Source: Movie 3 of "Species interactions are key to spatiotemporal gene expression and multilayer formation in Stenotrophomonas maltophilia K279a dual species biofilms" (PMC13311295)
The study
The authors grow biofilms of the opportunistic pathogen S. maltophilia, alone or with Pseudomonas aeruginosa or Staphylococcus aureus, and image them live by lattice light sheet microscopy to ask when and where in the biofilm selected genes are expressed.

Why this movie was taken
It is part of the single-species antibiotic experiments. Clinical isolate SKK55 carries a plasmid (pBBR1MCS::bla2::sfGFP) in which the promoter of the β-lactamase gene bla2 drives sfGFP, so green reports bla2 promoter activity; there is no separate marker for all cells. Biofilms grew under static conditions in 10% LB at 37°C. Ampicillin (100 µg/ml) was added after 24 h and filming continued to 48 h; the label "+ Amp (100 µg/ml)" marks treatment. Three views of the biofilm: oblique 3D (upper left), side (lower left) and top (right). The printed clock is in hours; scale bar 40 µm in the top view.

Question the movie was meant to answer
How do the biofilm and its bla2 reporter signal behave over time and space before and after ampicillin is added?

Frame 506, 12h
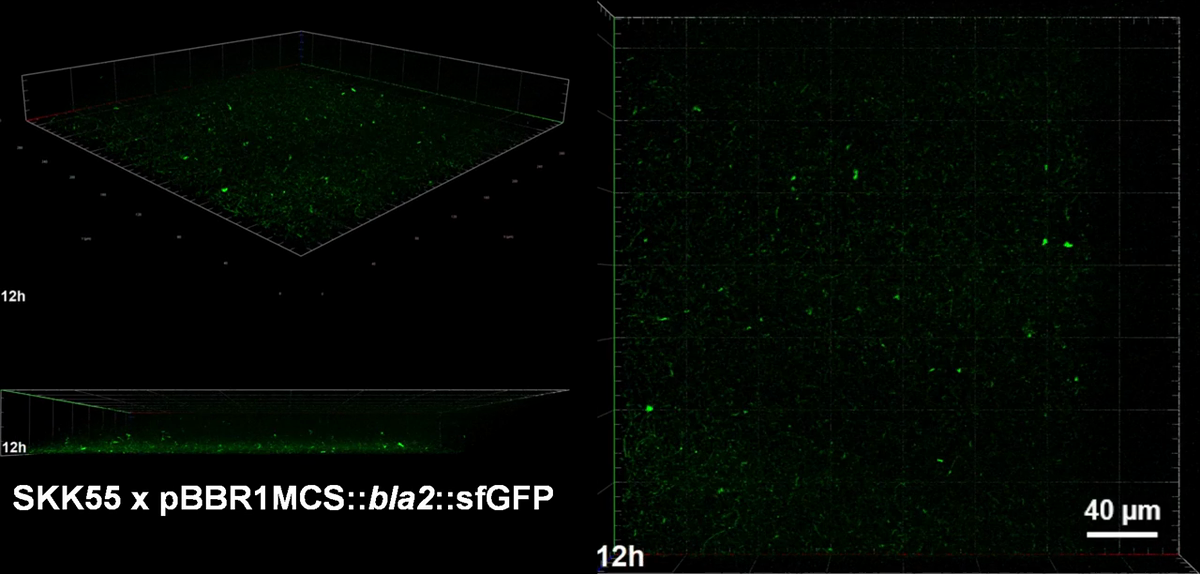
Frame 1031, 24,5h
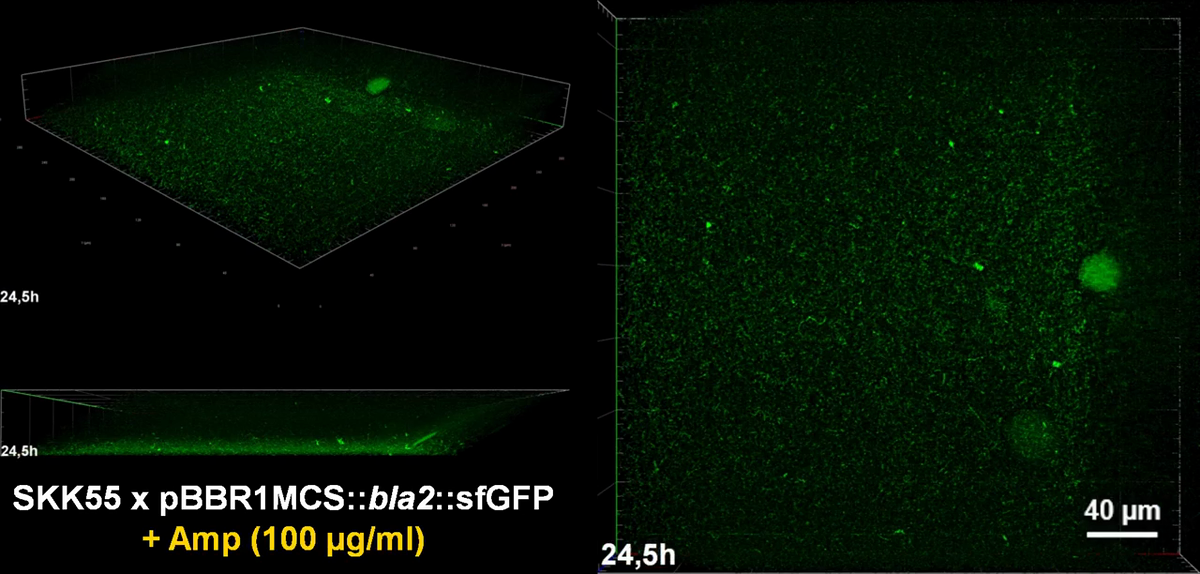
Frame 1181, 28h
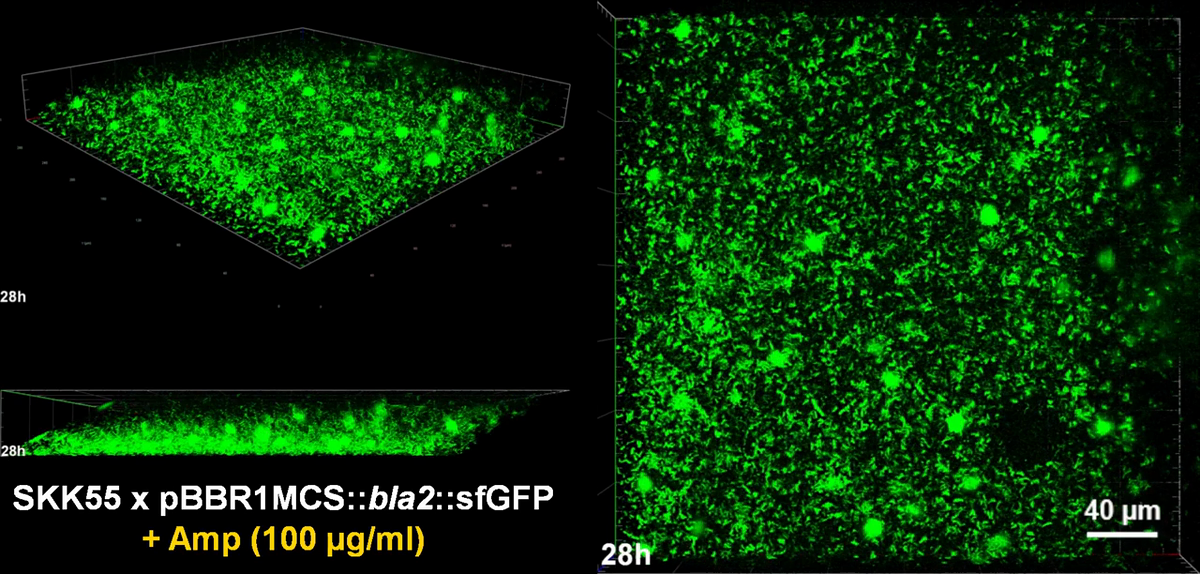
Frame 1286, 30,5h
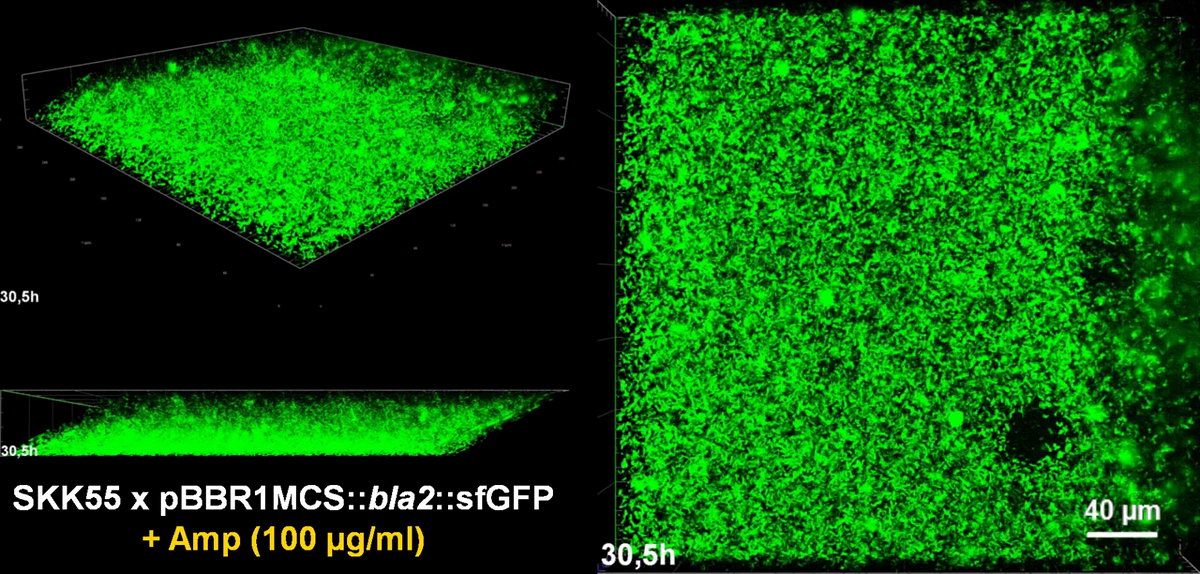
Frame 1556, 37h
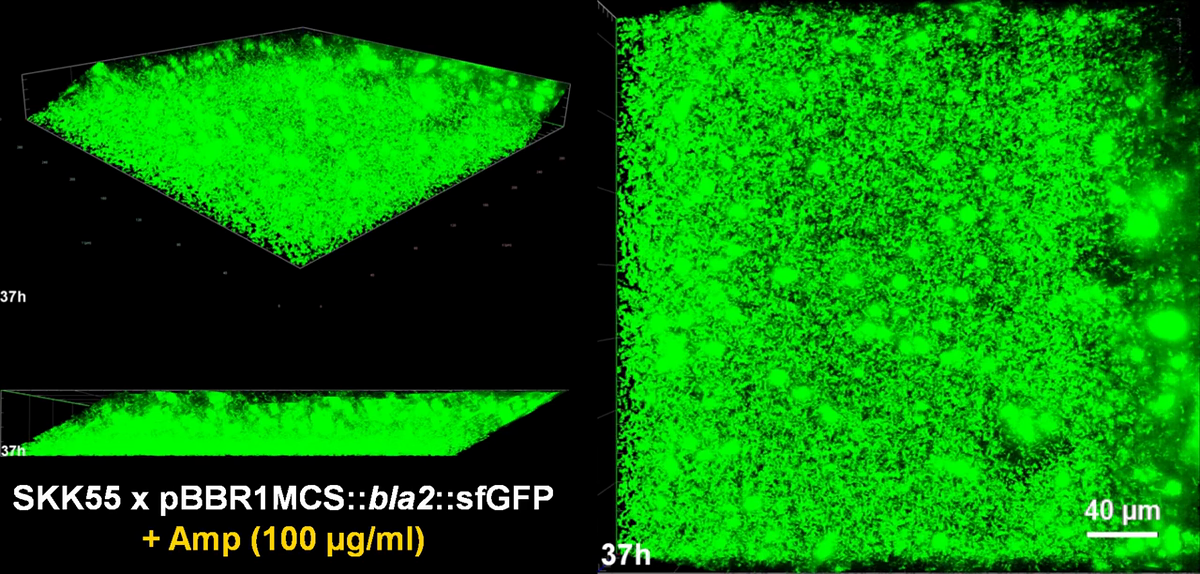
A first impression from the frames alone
A bright population fills the medium above the biofilm within an hour, before the basal lawn is fully bright. Seen: at 26 h the volume above the base is nearly empty of bright cells. At 27 h separate bright rods occupy almost its whole height, while the basal lawn is still incomplete; by 28 h the base is brighter and the top is dimmer. Division of basal cells cannot fill this volume so fast. Inference: previously invisible planktonic or loosely embedded cells switch on first, or ampicillin triggers mass dispersal of induced cells that later settle. Either would make the upper, non-attached population the lead responder.

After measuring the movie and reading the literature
Glowing cells first show above the biofilm
About two hours after ampicillin was added, brightly glowing clumps and single bacteria appeared just above the bacterial carpet, half an hour before the carpet itself brightened strongly; whether they landed there or switched on in place cannot be decided from this one movie.

What is missing comes first. There is no all-cell label, no raw stack and no imaging between half-hours, so the movie cannot show whether the first bright cells arrived or switched on where they were. A test against the visible lawn did not decide it.

Ampicillin was added to a day-old S. maltophilia biofilm in which green reports bla2 promoter activity. The first reader saw bright cells fill the space above the lawn between 26 and 27 h, and inferred that an unattached population responds first or disperses.

The event is real in this one movie, but overstated. At the skipped 26.5 h volume, 20 objects, 7 of them large, stand above the lawn where 3 small ones stood before. Signal just above the lawn has doubled; the base has gained 7%. By 27 h the base is rising strongly, with 47-55% of its projected area bright against about 1% at the top. The lead lasts one time point, and the base reaches half its final level first. Display changes fall at 24-24.5 h and cannot explain it.

Arrival or switching? The 7 large raised objects would have been seen at 26 h at 15% of their brightness (7 of 7) or 10% (6 of 7), so they were absent or at least about tenfold dimmer. That favours arrival. Against it, 11 of 26 clump sites were already in the brighter quarter of the field at 26 h (6.5 expected). Bright objects at 26.5 h show no excess on visible lawn cells (10 of 61, chance 22%), nor at the next step (67 of 328, chance 20%). But even unmoved dim cells match weakly (228 of 825), and the confidence limits admit lawn cells switching on. After onset 9 of 26 clumps keep their place to 27 h (chance 2.8); 17 do not. I put arrival at 0.42, switching on in place at 0.38 and upward dispersal at 0.12.

With ampicillin from the start the base brightens first; the untreated side shows no event. Neither repeats this design.

The paper reports upper-layer induction, credits penetration, and plots the step in Fig. 4A. It does not mention raised objects first, and its statement that lower layers barely respond sits poorly with its own heatmap. The image of Fig. S1 could not be opened. Outer cells inducing beta-lactamase is already known in P. aeruginosa microcolonies (cited in PMC6438888). What is left as new is the order at onset; deposition remains a hypothesis. A constitutive second colour and minute-scale imaging from 26 to 27 h would settle it.

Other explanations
R1, cells or clumps already above the lawn but nearly dark, switching on in place (about 0.38). For: 9 of 26 clumps hold position after onset; 11 of 26 sites are slightly bright beforehand; sparse dim objects up to 50 um in Fig. 4A before the drug. Against: for the 7 large raised objects it needs at least about a tenfold rise in 30 min.

R2, induced lawn cells detach upward, mass dispersal (about 0.12). For: 17 of 26 clumps do not stay; base holds most bright area by 27 h. Against: base rose only 7% when raised clumps appeared. Not excluded.

R3, growth of basal cells: 0.01. Objects rise 7 to 428 in an hour.

R4, display or stage artefact: 0.02.

R5, clumps stirred up by adding the drug: 0.05 alone. Large faint bodies pass at 24-25.5 h, but bright objects come about 2 h later.

Later in-place brightening of the lawn is compatible with all of these.

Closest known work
PMC13311295 (source, opened) is nearest: same data, upper layers respond, credited to penetration. Left as new: the order at onset, raised objects first at 26.5 h, and an early patch at heights the text says barely respond.
PMC6438888 (opened in passages): P. aeruginosa biofilms under beta-lactams; cites Bagge 2004a for beta-lactamase induction at microcolony peripheries. Same kind, outer cells respond; differs in attached microcolonies and no suspended cells. Bagge itself not found or read.
PMC4667094 (opened in passages): bla_L2 reporter heterogeneous between K279a cells; no biofilm height or time course.
PMC13228419 and PMC2677461 (abstract openings only): coupled planktonic and biofilm E. faecalis under beta-lactam; suspended P. aeruginosa aggregates. Neither reports reporter timing by height in what I read.

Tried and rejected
Whole-volume filling at 27 h and general dimming of the top by 28 h: rejected. Display rescaling: rejected. 'Clumps largely stay put': withdrawn, 9 of 26. 'The visible lawn does not switch on': withdrawn, the confidence limits are too wide. Raw frame correlation is contaminated by the fixed grid overlay; a check mixed already-bright pixels; neither is used for the claim. Map correlations of 0.28 and 0.29 against null 0.08 show some persistence but not how many clumps persist. Eight literature searches run, mostly returning clinical surveys.

